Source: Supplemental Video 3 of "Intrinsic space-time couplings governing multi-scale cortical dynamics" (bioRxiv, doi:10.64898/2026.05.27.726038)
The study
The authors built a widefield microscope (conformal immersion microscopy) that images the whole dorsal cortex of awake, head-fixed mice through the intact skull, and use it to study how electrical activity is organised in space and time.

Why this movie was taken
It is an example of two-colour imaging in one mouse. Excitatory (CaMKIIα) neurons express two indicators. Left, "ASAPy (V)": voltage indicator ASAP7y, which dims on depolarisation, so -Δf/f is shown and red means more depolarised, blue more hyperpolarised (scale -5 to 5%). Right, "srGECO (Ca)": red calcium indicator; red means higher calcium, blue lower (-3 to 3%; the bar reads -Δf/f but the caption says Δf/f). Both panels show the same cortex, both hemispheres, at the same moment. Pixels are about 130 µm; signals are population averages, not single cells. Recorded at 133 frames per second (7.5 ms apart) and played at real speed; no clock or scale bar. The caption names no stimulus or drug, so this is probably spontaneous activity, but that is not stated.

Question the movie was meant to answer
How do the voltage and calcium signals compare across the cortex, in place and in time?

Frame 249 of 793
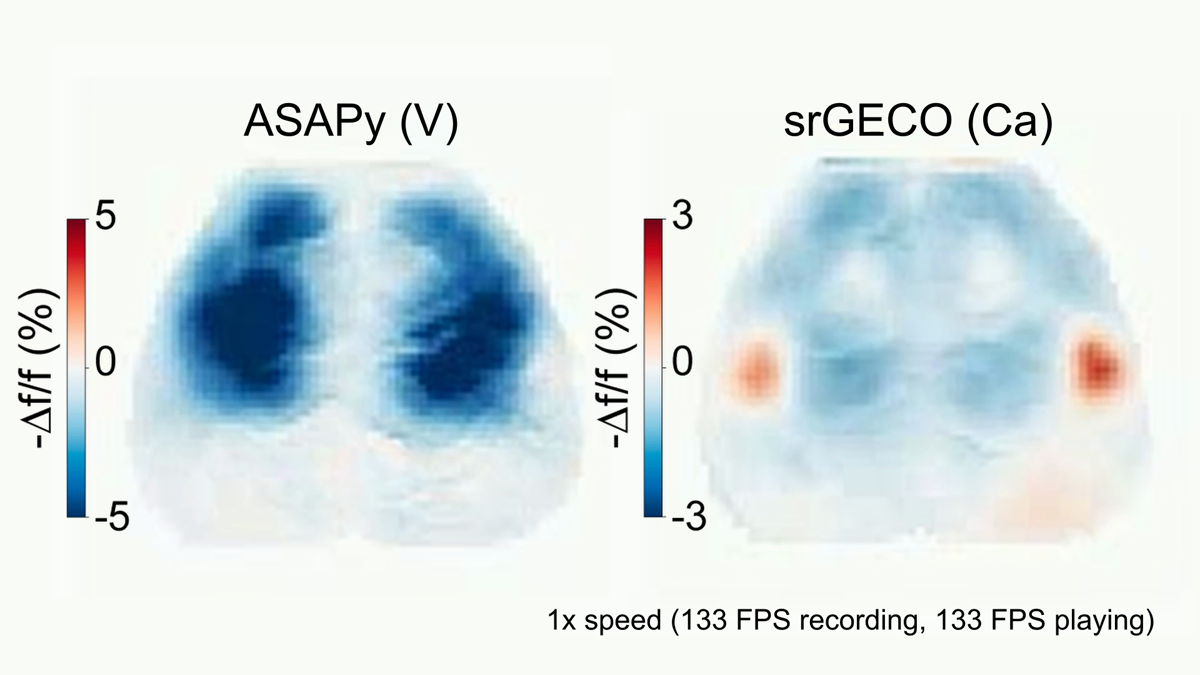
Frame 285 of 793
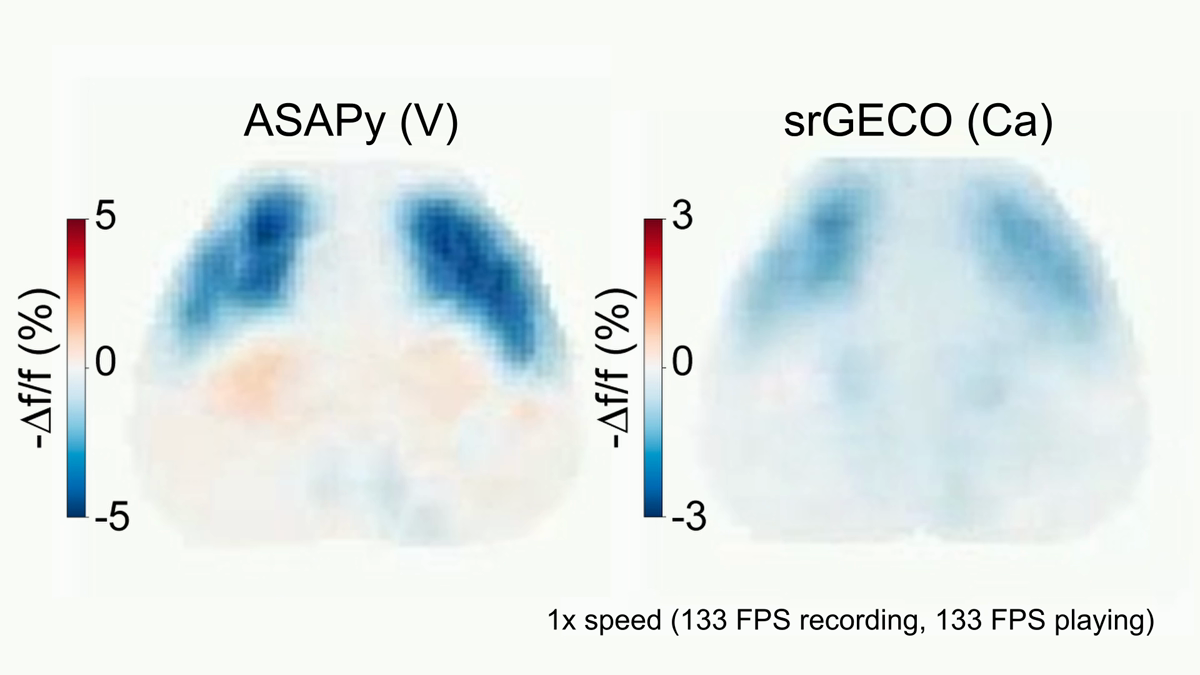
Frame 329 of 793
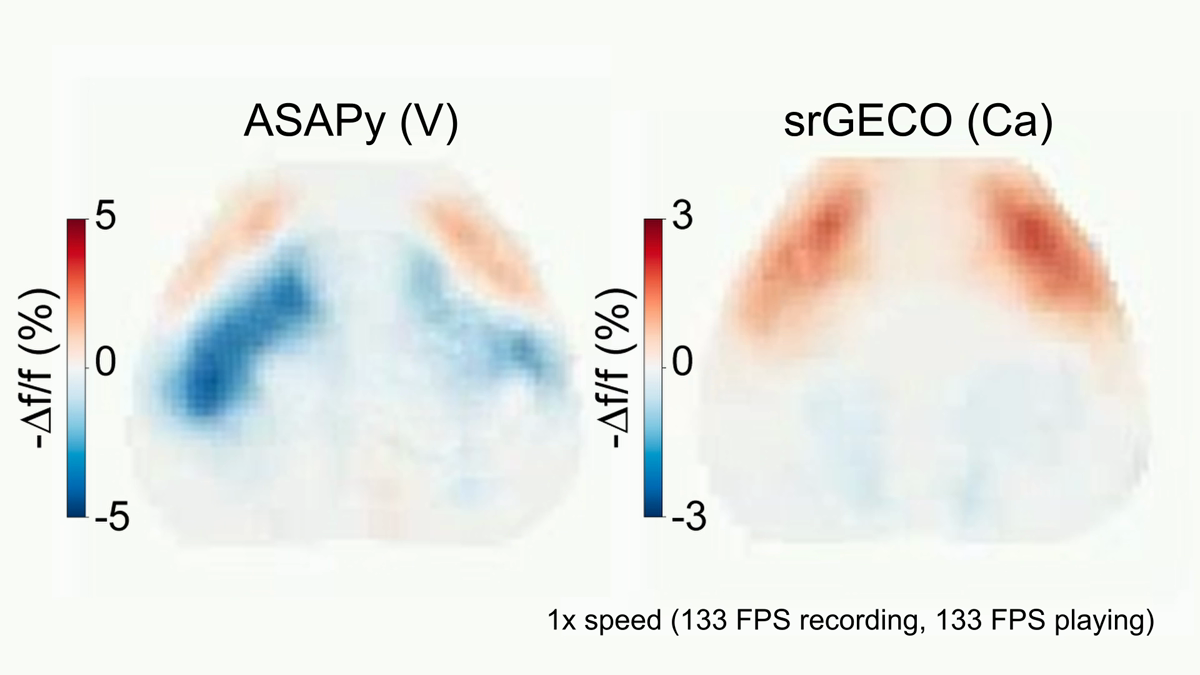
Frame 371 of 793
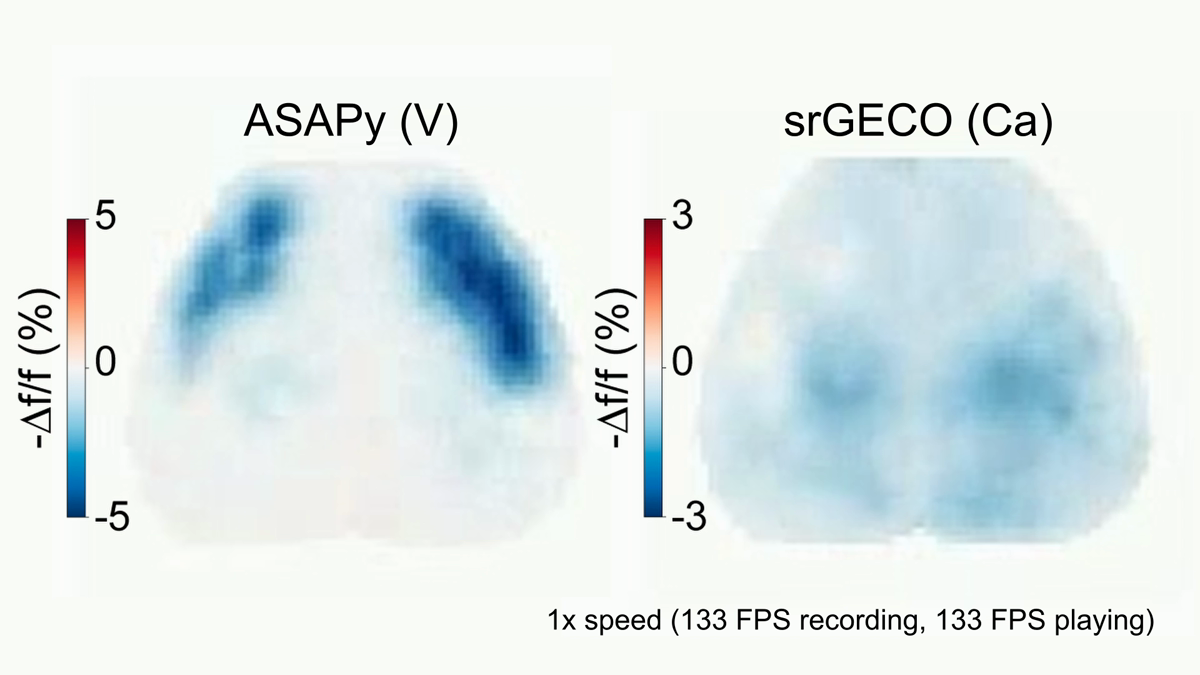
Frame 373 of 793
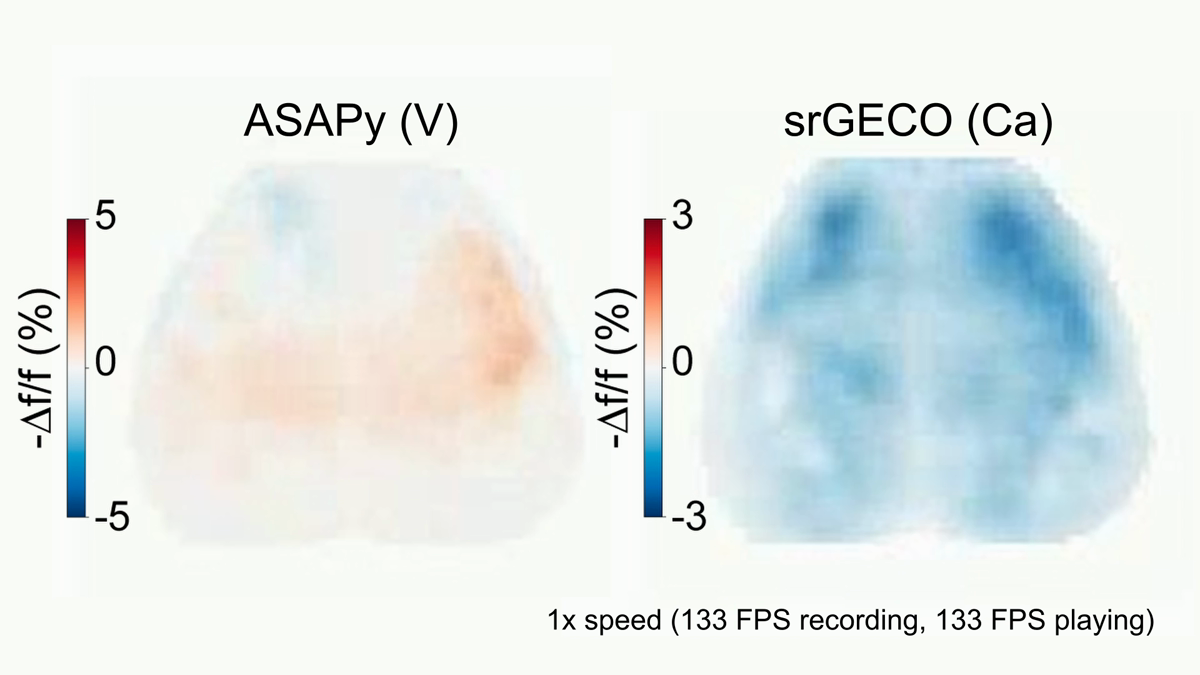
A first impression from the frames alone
Display sign separates two kinds of voltage-calcium event: broad events have both sensors changing brightness in the same direction. ASAP7y is shown inverted and srGECO is not. True coupling (depolarisation with calcium rise) therefore gives the same display sign but opposite raw brightness changes. A shared optical change, such as haemoglobin absorption or motion, gives opposite display signs. Frames 402 and 525 show vessel-like positive voltage with a broad calcium fall, so both sensors dimmed. Frames 217, 258 and 607 show slightly negative voltage at the posterior midline and outer rim with a broad calcium rise, so both may have brightened there, although central cortex in 217 and 258 has the same sign in both maps. The strip rhythm (285, 299, 329) and the visual patches in frame 73 have matching or lagged same-sign maps, which shared shading cannot easily produce. The notes saw opposed broad signals but did not use the sign as a test. Inference: the movie may contain its own control for separating neuronal from optical events.

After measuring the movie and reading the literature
Opposite colours sit over midline, not broad events
Where two fluorescent sensors brighten and dim together in this mouse brain movie, it is mostly along the midline, as changing blood could cause, but most large cortex-wide calcium swings in the movie do not follow that rule.

The deciding test, a reflectance or inert-fluorophore channel, cannot be run on this movie, so blood is inferred throughout.

The first reader saw a neat property of the recording. ASAP7y dims when neurons depolarise and is shown inverted; srGECO brightens with calcium and is shown upright. Real coupling should give matching colours, while anything that shades both sensors should give opposite ones. The proposal was that cortex-wide events carry the optical sign.

Some frames are real. At 401 and 525 opposed pixels outnumber matching ones about six to one, and voltage shows vessel-like lines that reverse colour at 533. But 217 and 607 are mainly same-signed, with opposed patches. Opposition dominates in 15 of 54 broad-calcium frames, below the chance median of 25. As a rule for broad events in this movie, the claim fails. Under LSD the count is 29 of 53, without a null, so I do not extend this to drug states.

What remains is spatial and modest. Four fifths of the negatively correlated pixels lie near the midline, including a posterior tip with r -0.52 that was selected for being negative. The regions drawn beforehand, midline and posterior midline, did not differ from chance. Across 5 two-colour panels, local midline or posterior opposition appears in 3, and a whole-midline effect is significant in 1, LSD; ketamine and diazepam show none. A single hand-picked vessel template in voltage predicts lateral calcium in held-out frames (r -0.39, outside null) and midline calcium (r -0.67). Yet calcium does not carry the same fine vessel pattern (r 0.08), as simple shading would require, though red-channel vessels have low contrast.

Blood or vessel motion is still the likeliest cause, since only the heartbeat band is regressed and the authors themselves call the LSD midline signal probably haemodynamic. I put this at about 0.65.

The sign is not a clean control. Bleedthrough coefficients fitted on fluctuations that may include blood can push the sign either way. The paper's own visual-flash response is opposed and read as hyperpolarisation. Calcium lag creates chance opposition. The file's frames also seem further apart than 7.5 ms (inference).

Using a second fluorophore to expose blood signals is established, as is vessel occlusion. The small remainder is a signed map as a warning flag for contaminated pixels. I did not view Fig 4 or Extended Figs 6 and 7, which show related two-colour drug data.

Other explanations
1. Under-corrected ASAP7y bleed into red: gives opposed sign at zero lag. Against: the strip has far larger voltage yet r +0.37. The per-pixel coefficient is high at midline and rim, so it may contribute there. About 0.15 as main cause of the midline opposition.
2. Over-corrected bleed: coefficient is fitted under 515 nm light on fluctuations that can include blood and motion. It would fake the SAME sign, so matching colours do not prove neural coupling. Untested, and it also weakens reading B.
3. Real neuronal divergence: the paper's visual-flash response is V negative with Ca positive (Fig 3h), so opposed sign is not proof of artefact. About 0.1 at the midline; open for lateral frames 389 and 373.
4. Calcium lag: opposite instantaneous signs arise by chance (null 25/54). Probably explains many lateral opposed pixels; about 0.1 for the midline.
5. Inverted calcium panel: disfavoured by positive coupling in strip and centre (0.59, 0.55 one kept frame later), up to 0.90 in diazepam, and the caption.
6. Motion of high-contrast vessels: part of A, not separable from blood without raw frames.

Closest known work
Nearest: the source preprint itself (opened): midline V and Ca power under LSD, same place, called likely haemodynamic; unsigned and LSD only.
PMC10570354, JEDI-1P (opened at passages): shared blood and motion signals in a voltage indicator and an inert red protein, removed by regression. Same principle; second fluorophore is inert, no calcium.
PMC12119086 (opened at passages): GFP shows blood occlusion comparable to sensor signals, linked to vessel width; no second sensor or sign test.
PMC11177117 (opened at passages): green acetylcholine and red calcium sensors with reflectance; corrects haemoglobin darkening; no opposite-polarity test.
PMC9518861 and PMC8901740 (abstracts only): two-channel or ratio correction of motion.
Left as new: only the use of an inverted-voltage/upright-calcium sign map as a location flag. Not found in seven searches of titles and abstracts in the open collection, which is weak evidence of absence.

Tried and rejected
Decode including the title card and background was discarded. The map labelled '60 ms lag' (8 file frames) showed no coupling; the label assumed 7.5 ms frames and is not trusted. Slow/fast band split did not separate two signals; midline and posterior midline were inside their slow-band nulls. Unadjusted vessel template (r -0.42) was confounded by lateral voltage (-0.38), so the partial version was used. Matching the template in calcium failed (0.08). The outer-rim claim holds only in some frames; rim r is +0.16 overall. The saline midline slope is meaningless because r is 0. Checks stopped on code errors; only printed numbers are used. No vessel mask from raw images and no null for the Video 4 broad-frame counts were run.

